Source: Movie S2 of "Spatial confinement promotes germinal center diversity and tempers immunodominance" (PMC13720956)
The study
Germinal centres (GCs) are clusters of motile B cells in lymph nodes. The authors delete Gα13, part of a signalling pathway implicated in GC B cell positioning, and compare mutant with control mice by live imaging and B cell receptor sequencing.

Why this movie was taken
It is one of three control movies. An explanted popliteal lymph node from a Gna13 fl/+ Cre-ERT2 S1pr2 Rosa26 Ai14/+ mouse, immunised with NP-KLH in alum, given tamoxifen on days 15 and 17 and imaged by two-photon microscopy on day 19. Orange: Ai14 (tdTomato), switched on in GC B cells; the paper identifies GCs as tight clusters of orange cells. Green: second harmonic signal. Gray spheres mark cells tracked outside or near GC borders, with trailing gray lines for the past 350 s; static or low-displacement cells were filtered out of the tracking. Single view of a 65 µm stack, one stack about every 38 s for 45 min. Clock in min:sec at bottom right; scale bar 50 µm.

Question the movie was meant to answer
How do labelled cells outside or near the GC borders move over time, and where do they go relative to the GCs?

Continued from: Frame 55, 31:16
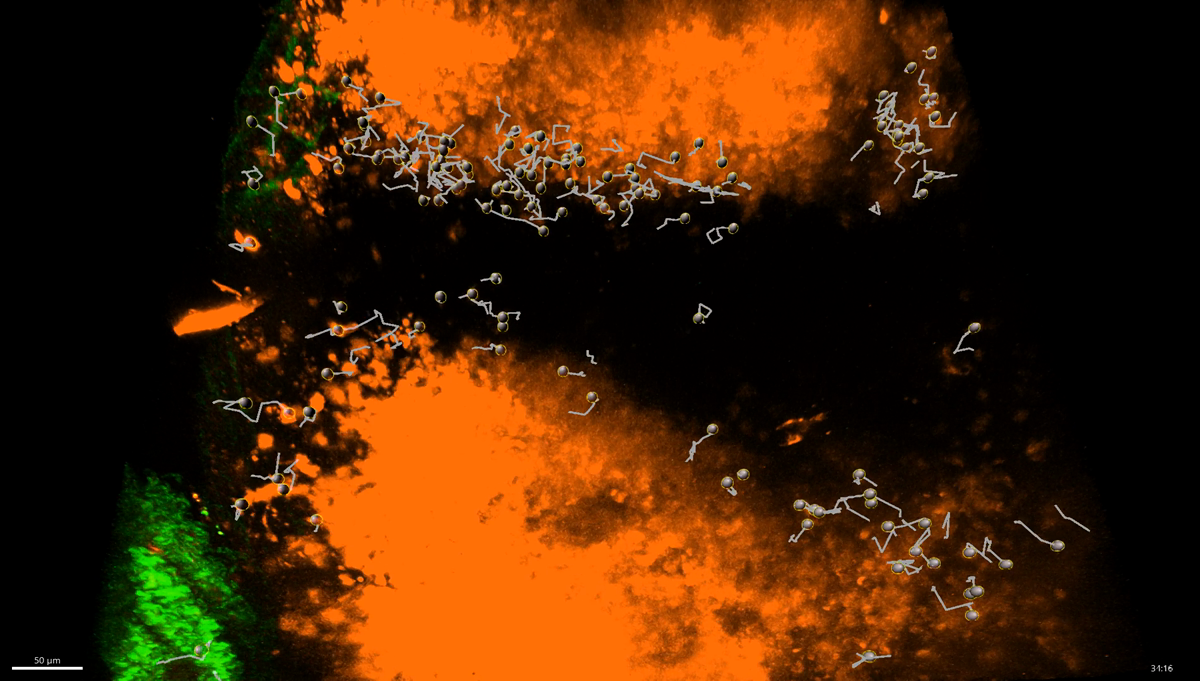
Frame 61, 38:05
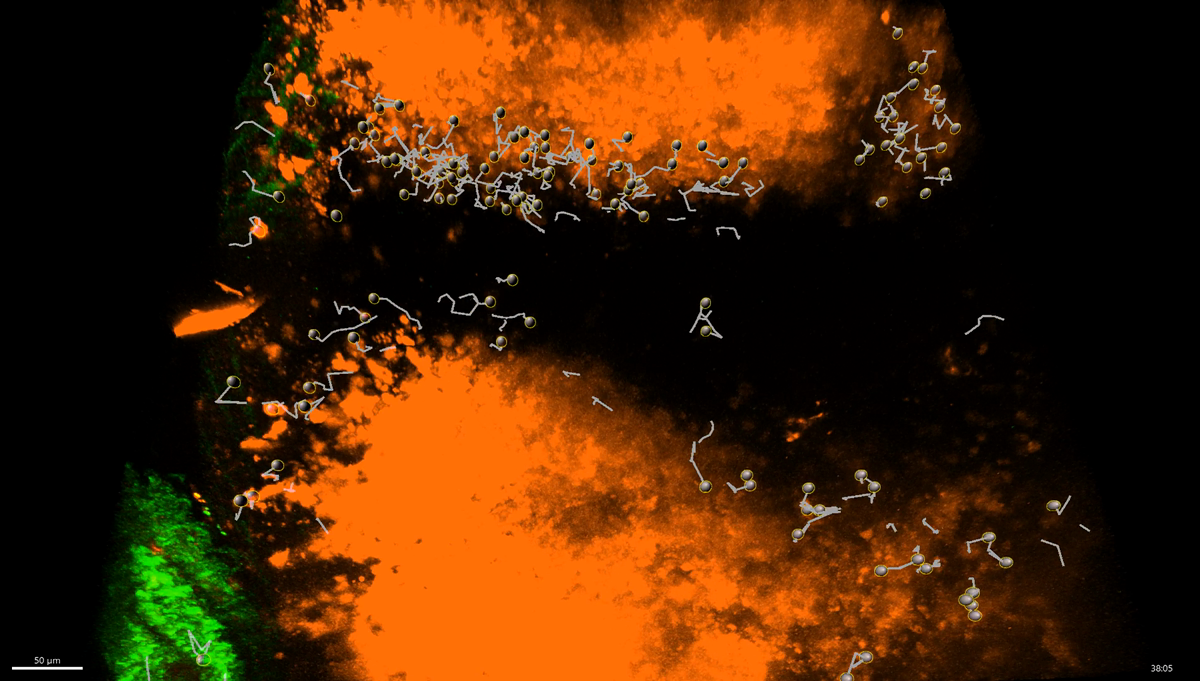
The attempted crossing still fails: the cell from the second GC circles within about 20 µm and ends some 10 µm back toward its own side, still in the gap. A second tracked cell, first detected beside it, instead moves about 25 µm toward the first GC. Neighbours heading opposite ways from nearly the same place argue against one strong cue pulling both. The track facing them from the first GC ends.

Traffic stays two-way elsewhere. Midway along the second GC's rim, the cell that had crept outward gains only a few micrometres more before its track ends, while a neighbour on an overlapping path slides about 20 µm deeper along the rim; together they resemble one cell reversing, but they are separate. Toward the collagen, another cell, its labelled body visible at first, moves some 35 µm from that GC's ragged fringe into the gap. At the first GC's collagen end, a cell crawls about 30 µm outward before its track ends; a new track just beyond could be the same cell. S1PR2-Gα13 restraint could favour the inward moves, but random turning could too. Many first-GC border cells still loop, and both clusters persist.

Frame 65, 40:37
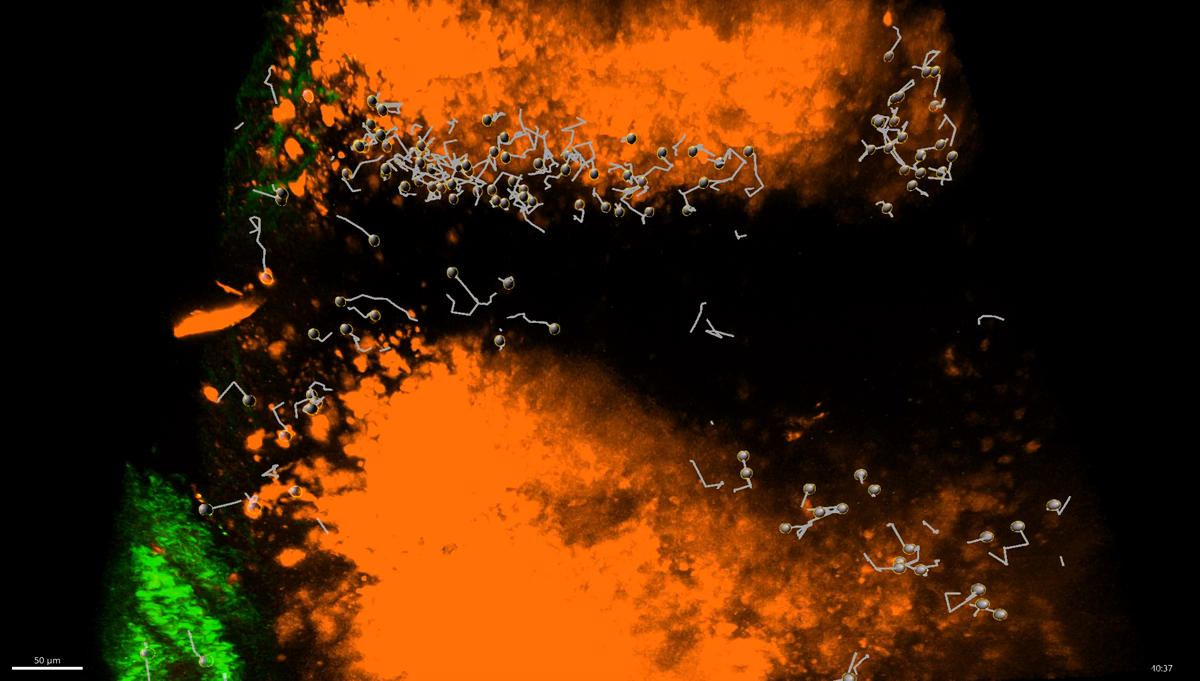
The attempted crossing from the second GC stays unresolved: that cell slides about 20 µm sideways through the gap, and at this moment its position is missing although its trail persists. The neighbour that had headed toward the first GC is no longer tracked. Either cell may have changed depth or been missed by tracking, so neither stopping nor arrival can be inferred.

A new excursion starts from the opposite side. At the first GC's collagen end, the track picked up last time moves about 30 µm farther into the gap, though one position is missing. Near the capsule, a brightly labelled cell runs steadily toward the second GC's side, about 33 µm at 13 µm/min; its visible body supports this track. A plasmablast or an outlying GC B cell would both fit.

The cell that had left the second GC's ragged fringe turns along its rim and slows, while another track beside it forks, with one arm heading some 25 µm toward the first GC. This could be a division, but overlapping or misassigned tracks are likelier. Rim cells otherwise loop, so any S1PR2-Gα13 restraint remains permeable to individuals.

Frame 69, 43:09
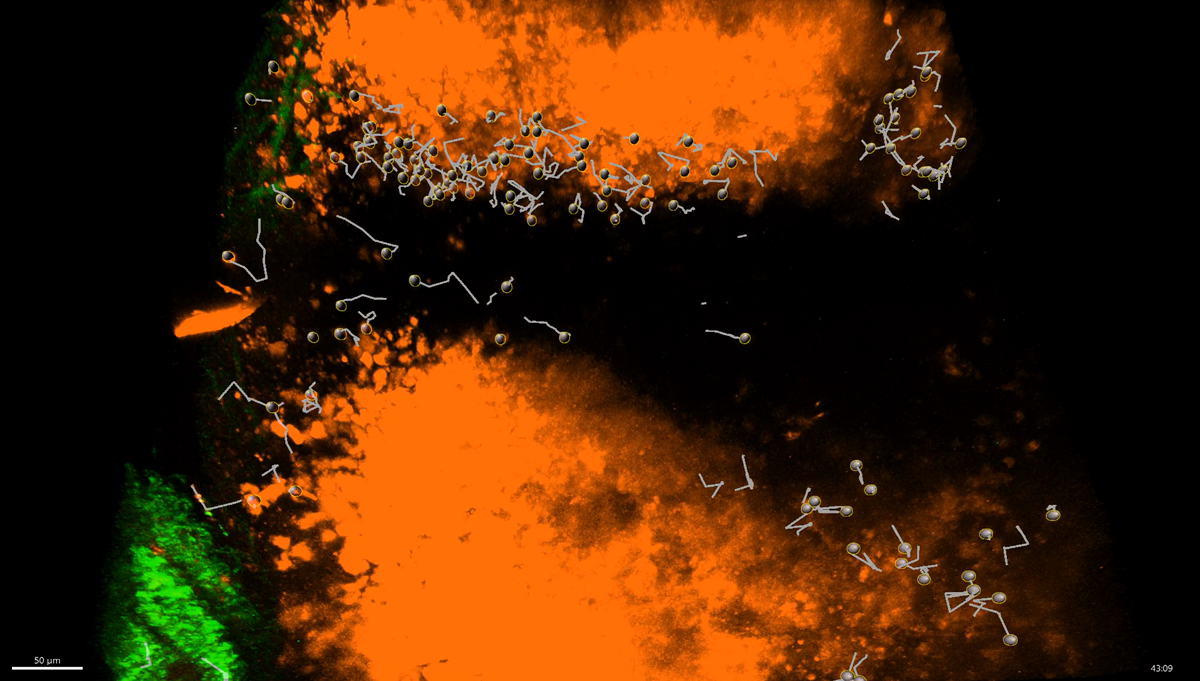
The border cells keep starting excursions, then stalling or turning, and none completes a visible crossing. At the first GC's collagen end, the wandering cell advances about 15 µm farther into the gap, almost all in the first step, then pauses and veers sideways. The brightly labelled cell near the capsule turns sharply beside the elongated cell and crawls nearly 30 µm back toward the capsule, slowing at the end, so its earlier run was not sustained travel to the second GC. Contact or tissue geometry might have turned it.

The forked track now separates: its leading cell pauses, then runs some 24 µm along the gap, while its neighbour barely moves. This favours overlapping tracks over division. Mid-gap, the cell from the second GC has a position again and moves only about 10 µm sideways, still far short of the first GC.

Such turning fits S1PR2-Gα13 bias or random motility. Both clusters persist.

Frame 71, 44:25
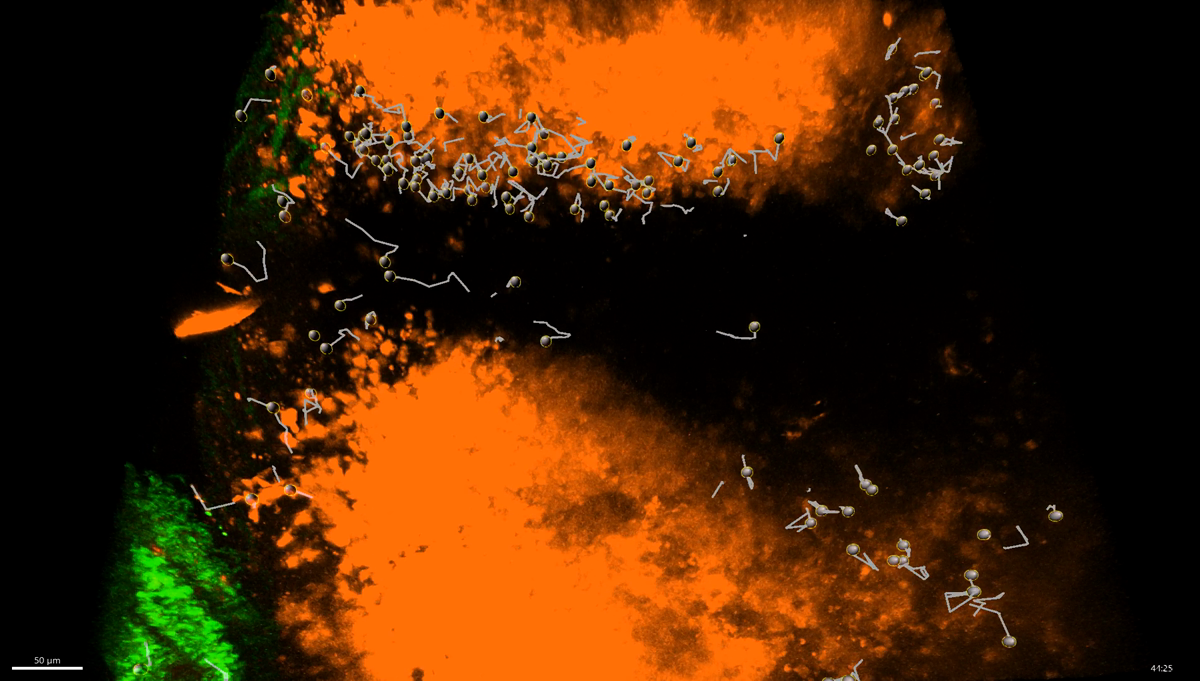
The border cells show their closest cross-gap encounter as the 45-minute recording nears its end. The leading cell of the former forked track, from the second GC's side, runs about 17 µm along the gap toward the capsule, although its position is missing at one time point. The cell that wandered from the first GC creeps only 6 µm, so their separation falls from roughly 27 to 11 µm. Converging paths do not show attraction or contact, because the two may lie at different depths.

The probable paired gap cell turns about 10 µm toward the first GC but remains far from it, while a cell near the second GC's rim doubles back some 13 µm. The bright cell near the capsule stays stalled.

Over the whole movie, labelled cells stray, pause and sometimes return, while both clusters persist and no tracked cell visibly crosses between them. This fits S1PR2-Gα13 as a permeable bias, but random turning in so short a recording could look similar; the comparison with mutants is needed.

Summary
Germinal centres (GCs) keep their shape while their B cells crawl continuously. From other work, S1PR2 signals through Gα13 to restrain outward migration; these controls should retain one Gna13 allele. Throughout the 45 minutes, both tdTomato-positive clusters persist while tracked border cells run, pause and turn, with sustained runs of roughly 8–16 µm/min.

By 12:01, some cells follow the second GC's rim, and by 17:08 a lone gap cell reaches its fringe. A cell leaves that fringe around 20:57, stalls, resumes toward the first GC by 28:33, then circles and slides in the gap to the end. By 34:16 a first-GC cell runs out from its own fringe and stalls; by 38:05 a cell beside the would-be crosser moves about 25 µm toward the first GC before its track ends. At 44:25, wanderers from opposite sides lie about 11 µm apart in projection. Many first-GC border cells loop locally, though their tracks overlap densely. The system thus looks like a stable population with mobile members, consistent with biased turning but also with random turning; two-photon studies inside GCs likewise found random walks too noisy to reveal weak chemotaxis (PMC5165234).

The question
Partly answered. Labelled cells near the borders mostly loop or run along their own GC. A minority enter the gap, where they stall, wander or turn back (28:33, 34:16, 38:05, 44:25), and at least one gap cell arrives at a fringe (17:08). No tracked cell visibly crosses between GCs or can be followed into a GC interior. Straying therefore occurs in controls; another control movie also has tracked cells between its GCs, whereas a Gna13 fl/fl movie marks GC-to-GC tracks. The net direction and rate remain unmeasured. Static cells were filtered out, tracks break or may swap, gap cells are often too dim to see beneath their markers, the single view flattens depth, and dense GC interiors hide entry. One control movie cannot show what Gα13 does; matched counts in mutants are required.

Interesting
First, gap traffic concentrates toward the collagen-bounded end, where the GCs lie about 120 µm apart rather than nearly 200 µm. Tracked cells there rise from one or two at a time in the first 10 minutes to seven to nine after about 31:06. The labelled area in the same zone changes little, so much of the rise could be tracking selection rather than new exits. It could be a cellular corridor, or simply a shorter distance plus easier detection near the capsule. Concentration: fairly sure; rise in real traffic and corridor: low confidence. Test with three-dimensional track density normalised for distance and depth, plus stromal labelling.

Second, some cells run 40–45 µm along the second GC's rim (by 12:01 and 20:57), for longer than the 1–2 min persistence reported for GC B cells. They may follow stroma or balanced guidance cues. The runs are fairly clear; guidance is uncertain. Compare track angles with randomised tracks, image follicular stroma, and block CXCR5 or S1PR2.

Third, the branched labelled cell fades from a solid body (0:00, 12:01) to faint fragments (38:05, 44:25), losing about 60% of its signal, faster after about 22 minutes. Nearby labelled tissue dims far less, so bleaching alone is unlikely. It may be retracting, dying or, most simply, drifting out of depth. Fading is clear; its cause is not, nor is the cell's identity. Check the z-stacks, then stain for stromal and macrophage markers and add a death reporter.

